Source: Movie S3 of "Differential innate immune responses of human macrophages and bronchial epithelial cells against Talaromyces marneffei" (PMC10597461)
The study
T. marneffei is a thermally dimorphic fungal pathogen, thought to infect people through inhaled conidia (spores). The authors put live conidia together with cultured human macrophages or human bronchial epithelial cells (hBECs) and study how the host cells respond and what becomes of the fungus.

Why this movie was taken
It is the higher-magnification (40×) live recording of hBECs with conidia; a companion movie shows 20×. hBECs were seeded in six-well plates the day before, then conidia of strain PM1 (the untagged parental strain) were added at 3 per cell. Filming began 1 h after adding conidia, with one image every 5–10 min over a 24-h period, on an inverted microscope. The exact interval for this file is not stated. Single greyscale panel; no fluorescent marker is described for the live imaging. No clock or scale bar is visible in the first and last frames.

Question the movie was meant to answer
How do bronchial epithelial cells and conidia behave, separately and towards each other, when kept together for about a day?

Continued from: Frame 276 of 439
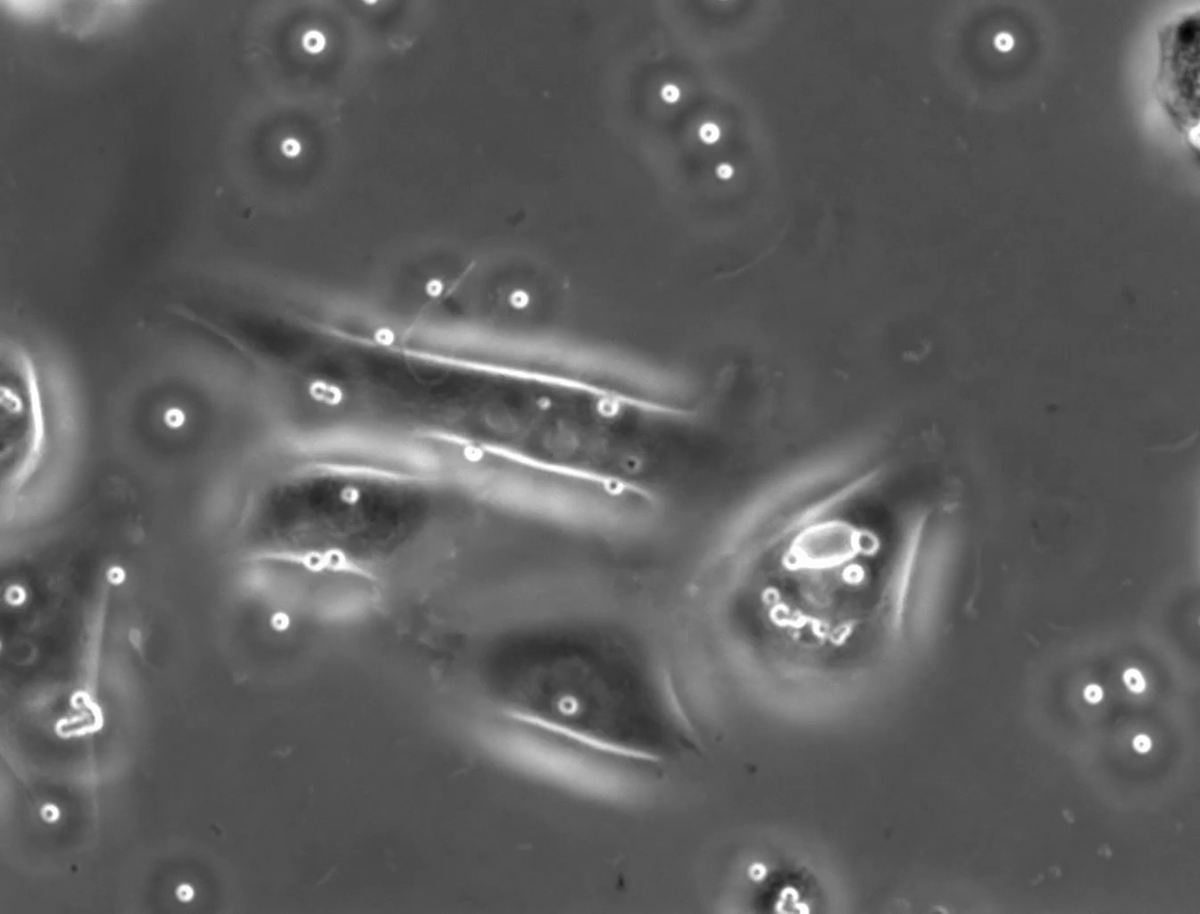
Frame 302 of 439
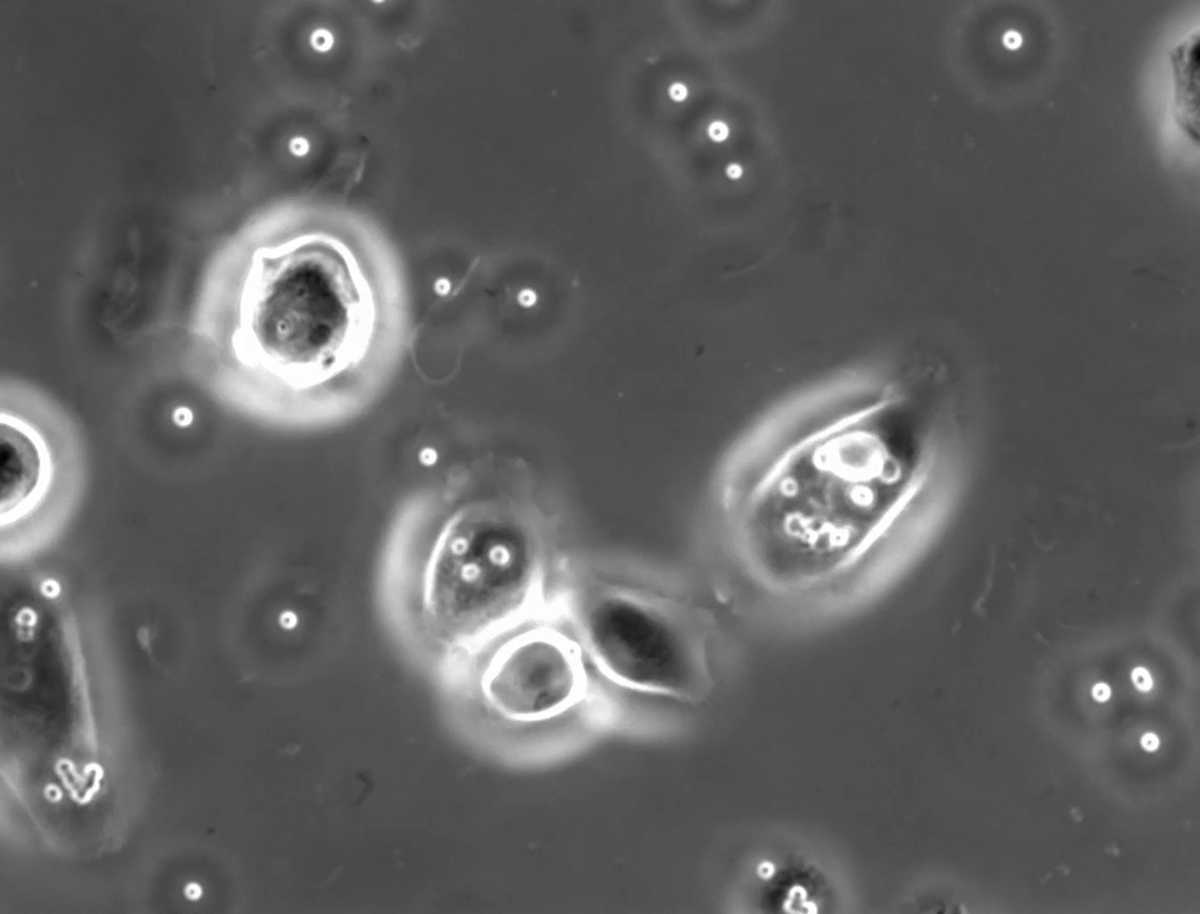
The one-spore cell has divided, so carrying a conidium did not prevent mitosis. It rounded up against its neighbours, probably as cortical myosin and osmotic pressure stiffened it, and a dark central band, most likely the metaphase chromosomes, then appeared. The cell pinched into two, each daughter with condensed dark material, and one daughter is already respreading while the other stays rounder. The spore cannot be assigned confidently to either daughter, so its inheritance is unresolved.

The large spindle first curved over its neighbours, spread a ruffled lamella, turned away, then abruptly rounded up after crossing to the upper left. It may be entering mitosis, but its irregular outline also fits detachment or stress. A conidium left on the substrate along its route probably came from its lower margin, again suggesting surface attachment.

The three-spore cell kept its load while pressed against the dividing cell. The loaded cell's vacuole rounded up but kept nearly the same outlined area, and its interior brightened, as expected if it is thickening with dilute fluid. Free conidia remain ungerminated.

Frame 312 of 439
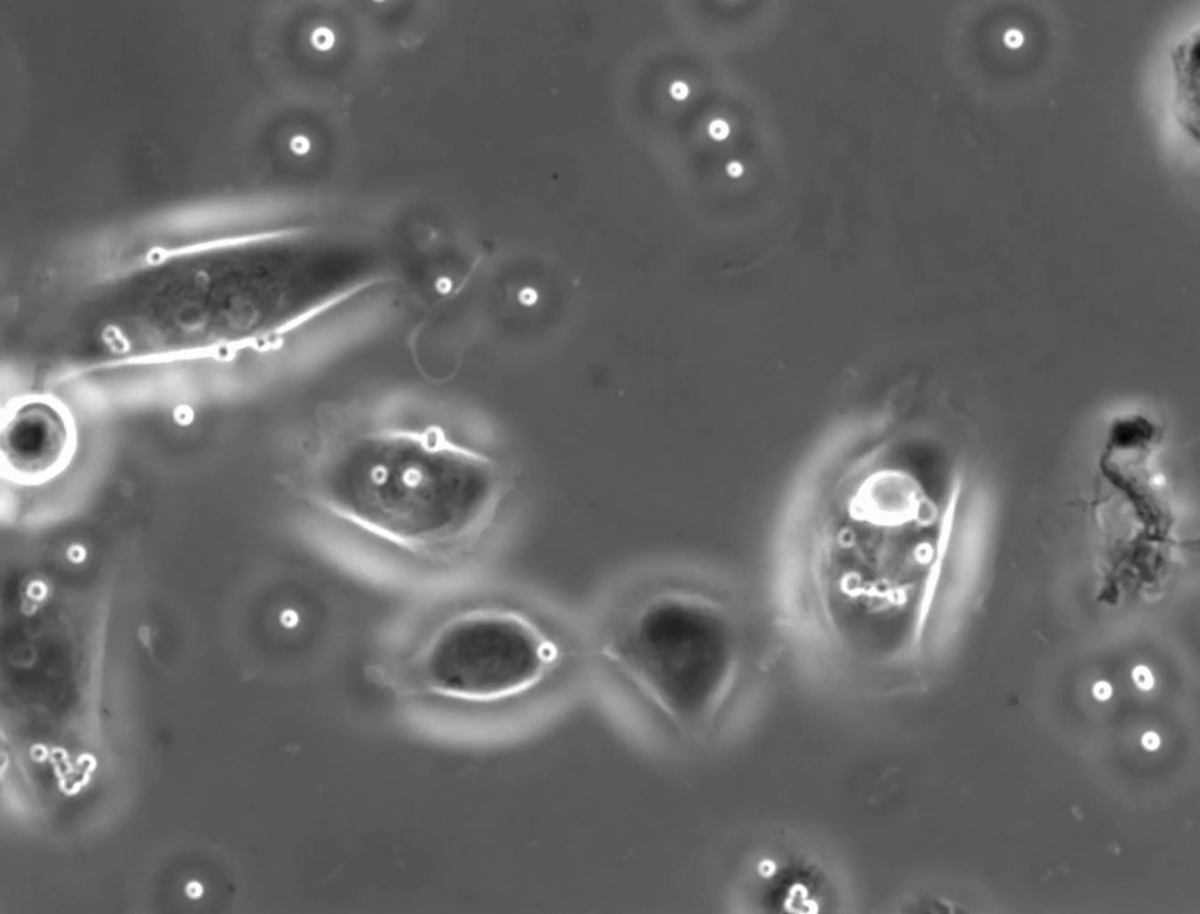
The large spindle's rounding was temporary, not mitosis: it respread within a few frames and elongated as one cell, so its cortex and adhesions recovered. Conidia travelled with it, including a pair near one end and others along its margins, while faint rings over its body remain ambiguous as internal spores or vesicles.

The rounder daughter of the divided cell has now flattened, and the sisters are moving apart with only a fine link or narrow contact between them. A conidium is visible on this daughter's margin facing its sister and moves with it. The other shows none, so the single spore probably passed to just one daughter.

The three-spore cell slid onto a conidium lying on the substrate. An elongated bright body on its margin is probably that spore overlapping one of its own, rather than budding. The loaded cell's vacuole has grown a little further and its interior is brighter still, which fits continued filling with fluid, with spores still at its rim. At the field's edge, a round cell briefly formed a necked shape, perhaps cytokinesis. Free conidia remain ungerminated.

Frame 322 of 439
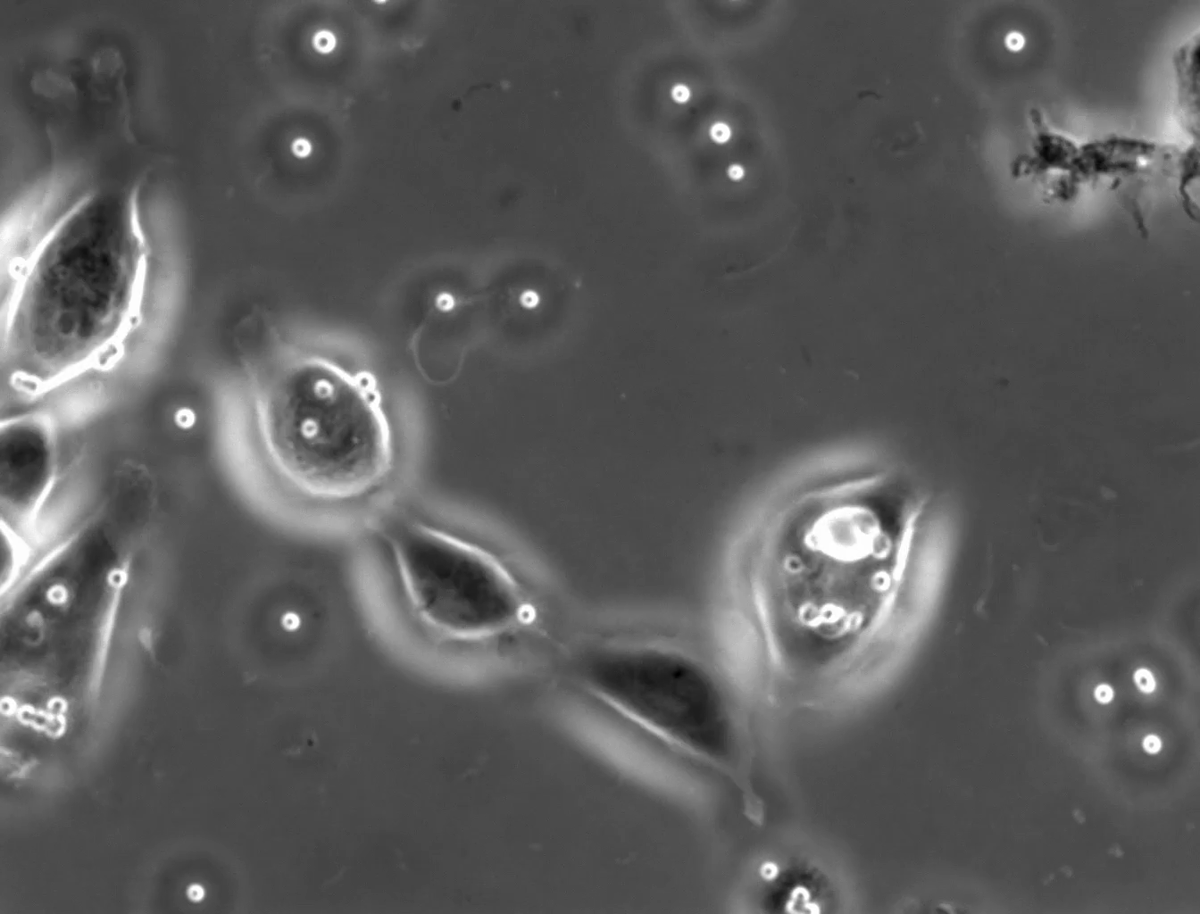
The large spindle's contact with the stranded spore has become a visible tug. As the cell's tip reached it, the spore was drawn about three spore diameters toward the cell, straightening its thread, then rebounded to within about one diameter of its old place once the tip withdrew. That large but incomplete rebound suggests the thread is a mainly elastic tether anchored to the substrate, which fits a retraction fibre and shows that contact alone need not overcome a spore's anchorage. The spindle then shortened and swung round sharply, keeping its other conidia.

The three-spore cell's elongated body has resolved into two round spores moving together along its margin, supporting pickup of the substrate spore over budding.

The sisters have moved farther apart, one stretching past the loaded cell; the spore stays with the other, which now touches the four-spore cell. At the field's edge, the rounded cell gave way to two spreading bodies, probably daughters, though cropping leaves this uncertain. The loaded cell kept its vacuole while its spores bunched again. Free conidia remain ungerminated.

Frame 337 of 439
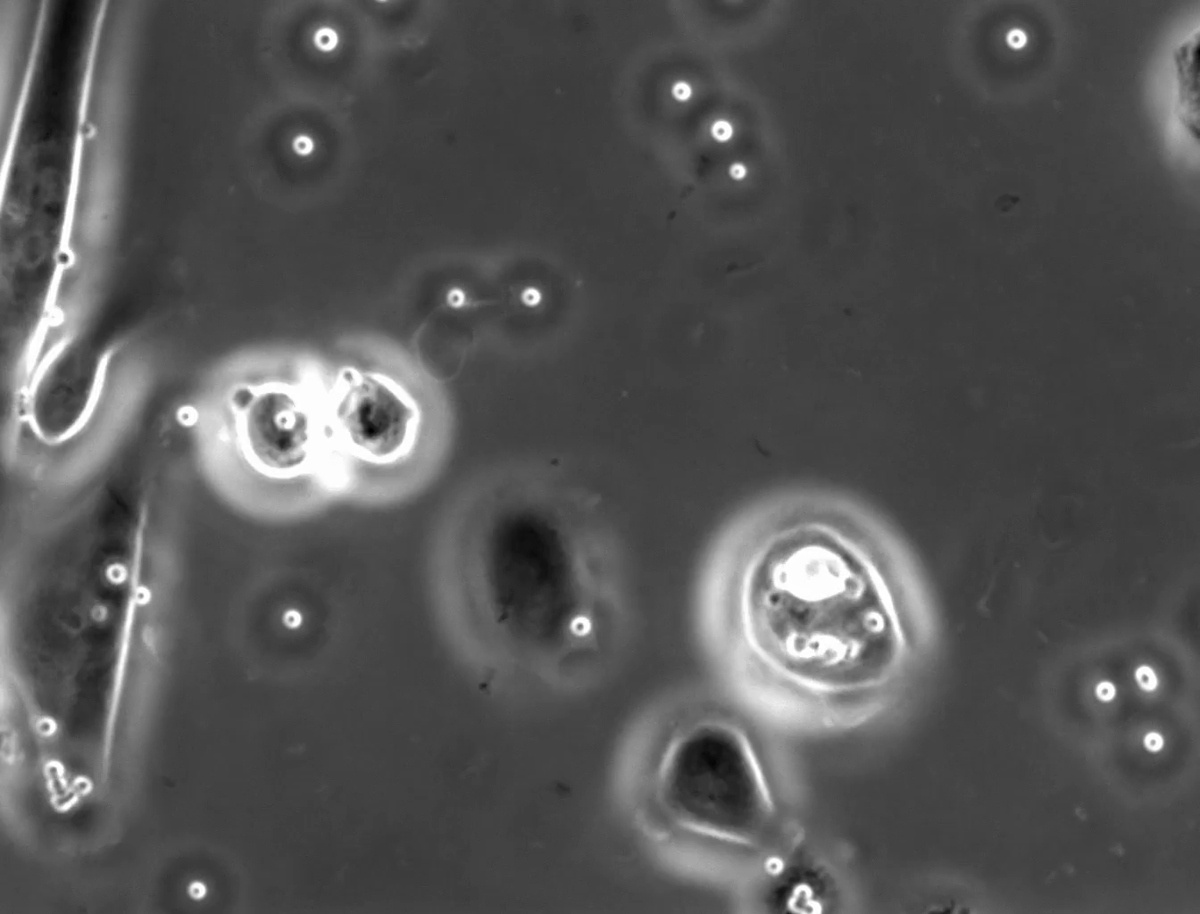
The four-spore cell has completed a division, the clearest sign yet that carrying several conidia does not block mitosis. It let go of its neighbour and became nearly spherical within a few frames, probably as its adhesions were remodelled and its cortex stiffened. It stayed round with dark, condensed contents for about ten frames, then cleaved quickly into two still-rounded daughters.

Its spores were shared: one daughter has a conidium over its body and another at its edge, while its sister has at least one at its margin. The fourth cannot be placed securely. The split probably reflects where spores lay relative to the cleavage plane, and would look the same for internal or surface-bound spores.

The earlier sisters have lost their fine link. The spore-bearing one flattened broadly, keeping its conidium; the other shortened and moved below the loaded cell. That cell has rounded, but its vacuole and bunched spores remain, so mitosis is not established. The upper-left spindle elongated with spores spread along its margin. Free conidia remain ungerminated.

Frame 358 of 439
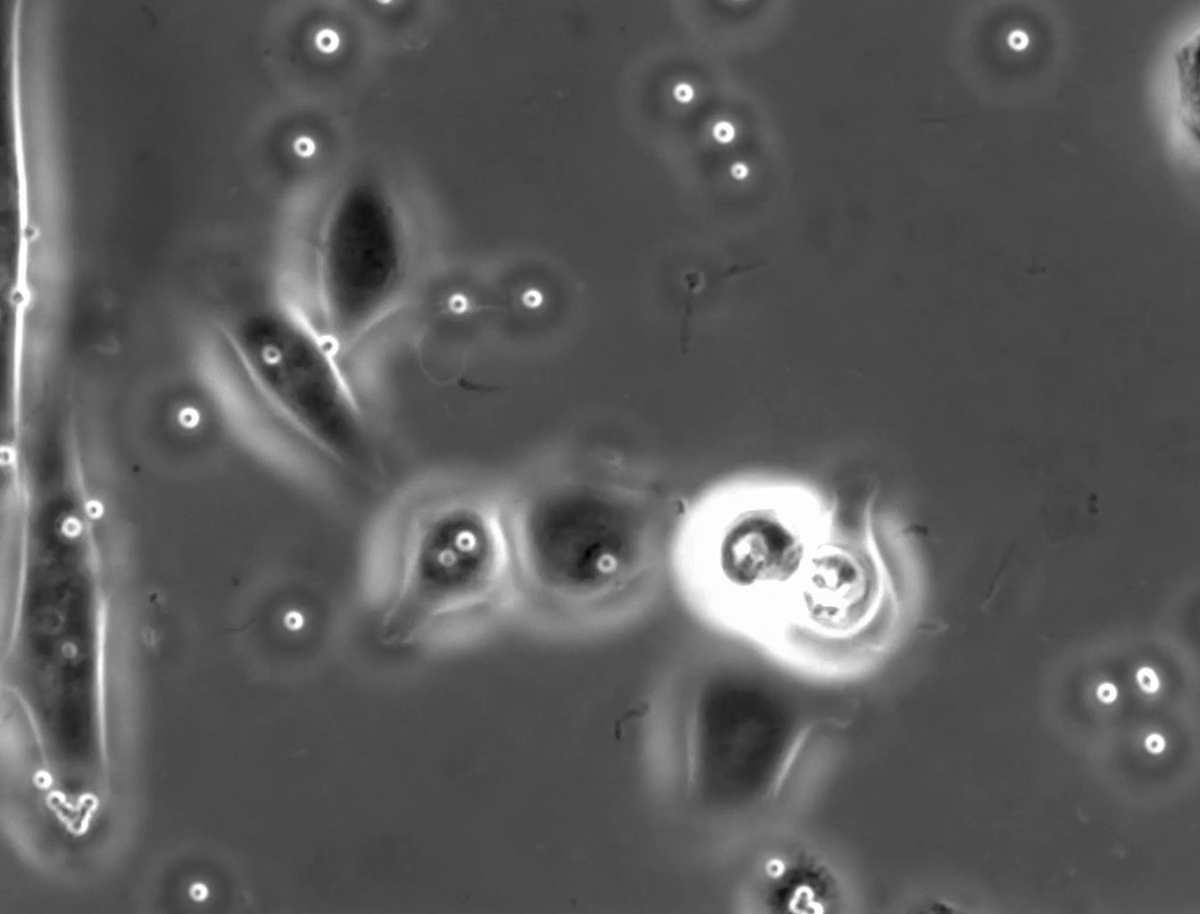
The heavily loaded cell has probably divided, so even its spores and vacuole did not prevent cytokinesis. It became spherical and stayed so for over ten frames, then quickly gave way to two touching rounded bodies, both with granular or ring-like contents. Without a clear metaphase plate, mitosis is inferred. The large vacuole is no longer distinct: it may have been split, fragmented or hidden by the bright rounding.

The four-spore cell's daughters are now flattening, and their inheritance is clear: two conidia each. One keeps a spore over its body and another at its edge; the other carries both over its body. They separated, one touching a spore-free cell from the left, its sister settling beside the one-spore cell.

The spore-free cell below the loaded one blebbed briefly, then smoothed and respread, suggesting transient cortical weakness rather than death. By the large spindle, a two-lobed body rotated without visibly lengthening, probably two attached conidia, although a septate fungal cell is possible. Free conidia remain ungerminated.

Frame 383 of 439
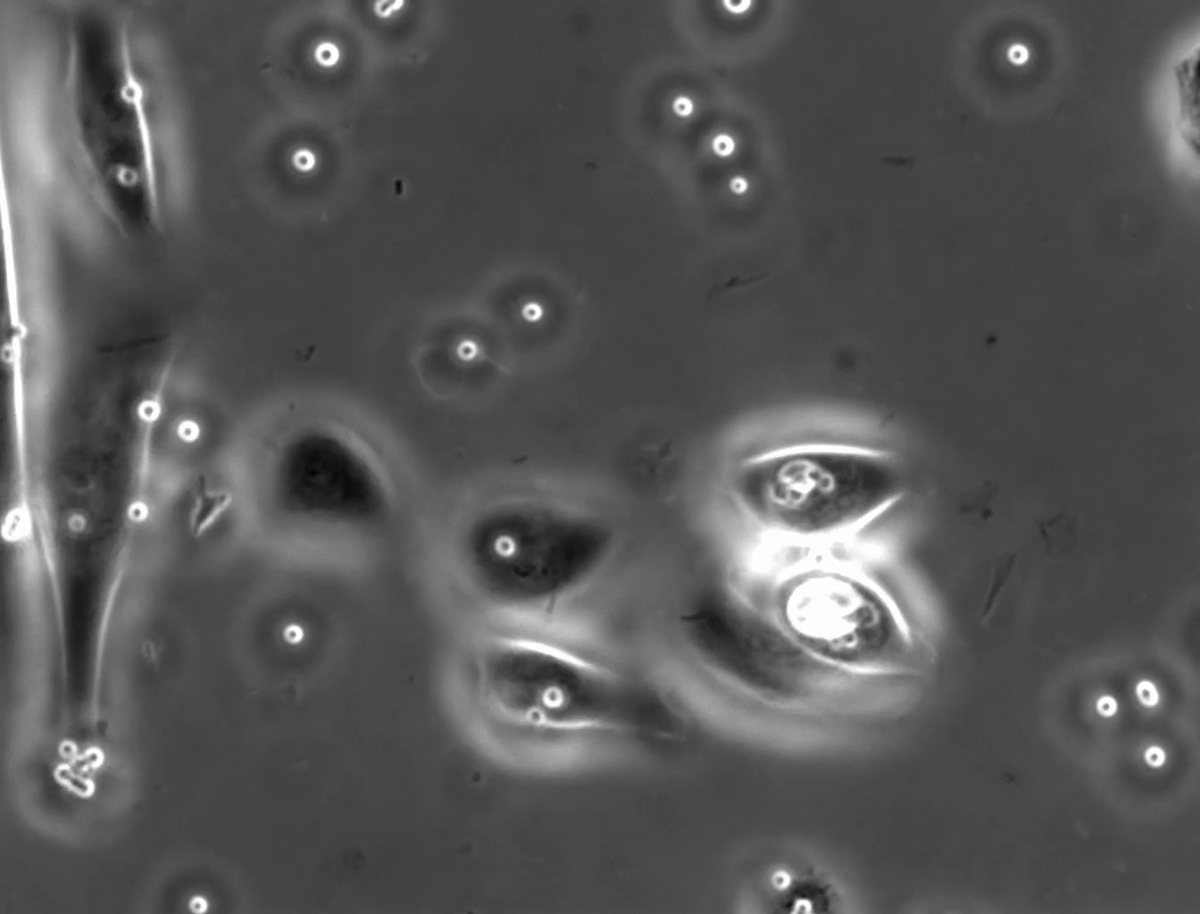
The heavily loaded cell's division now looks secure: its two rounded products stayed side by side, then flattened into separate lens-shaped cells, as daughters do when they rebuild adhesions. Ring-like spores lie over the upper daughter. The lower one holds a large, intensely bright compartment, about as wide as the vacuole before division, with spore-like bodies at its rim, so it probably inherited most of the vacuole. Spore counts are not readable.

The smaller pairs show binding outlasting contact. The upper two-spore daughter left its spore-free neighbour and migrated with both conidia to the field's edge, beside the large spindle and a second elongated, spore-laden cell. Its sister curved against the one-spore cell before edging apart; its two spores shifted relative to each other, so they are not rigidly fixed together.

The spore-free cell dragged the threaded conidium but released it. The spore recoiled only partly, leaving it about two spore diameters from where it began, suggesting its anchorage slipped or stretched. At the tail of that second edge cell, a lobed clump of conidia rearranged and now includes elongated bodies: perhaps joined conidia, though early fungal growth is possible. Most isolated conidia remain round, without germ tubes.

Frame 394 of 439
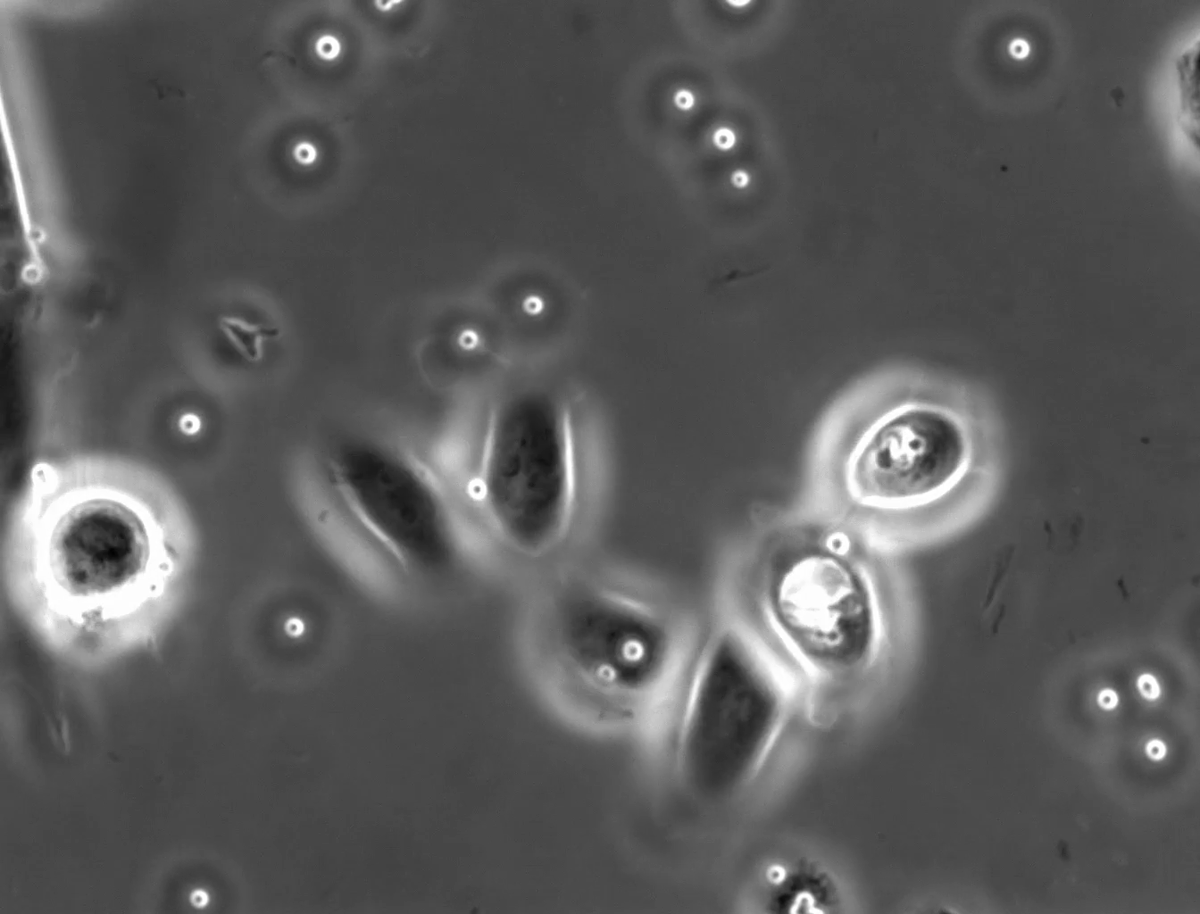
The spore-laden edge cell with the clump at its tail has detached most of its spread area and become nearly spherical, probably entering mitosis: its tail shortened within a few frames, drawing the spore clump toward the body, and the cell has since stayed round with dark contents. No metaphase plate or furrow is visible, so division is not established. This is not the large spindle, which lies beside it, mostly beyond the field's edge. Conidia remain around the round cell's rim, showing that binding withstands this cortical remodelling. Before retraction, the clump's elongated bodies resolved mostly into round rings, which favours adhering conidia over the early growth I raised.

The one-spore cell elongated and turned, and its conidium moved from over the body to its margin, again showing that overlap is not proof of uptake. The two-spore cell carried both spores toward the loaded daughters.

Those daughters have drawn apart. The upper has kept its ring-like contents and the lower its intensely bright mass, so both remain probable spore carriers; one conidium now stands clear at the lower daughter's margin, so part of its load is probably on the surface. Free conidia still show no germ tubes.

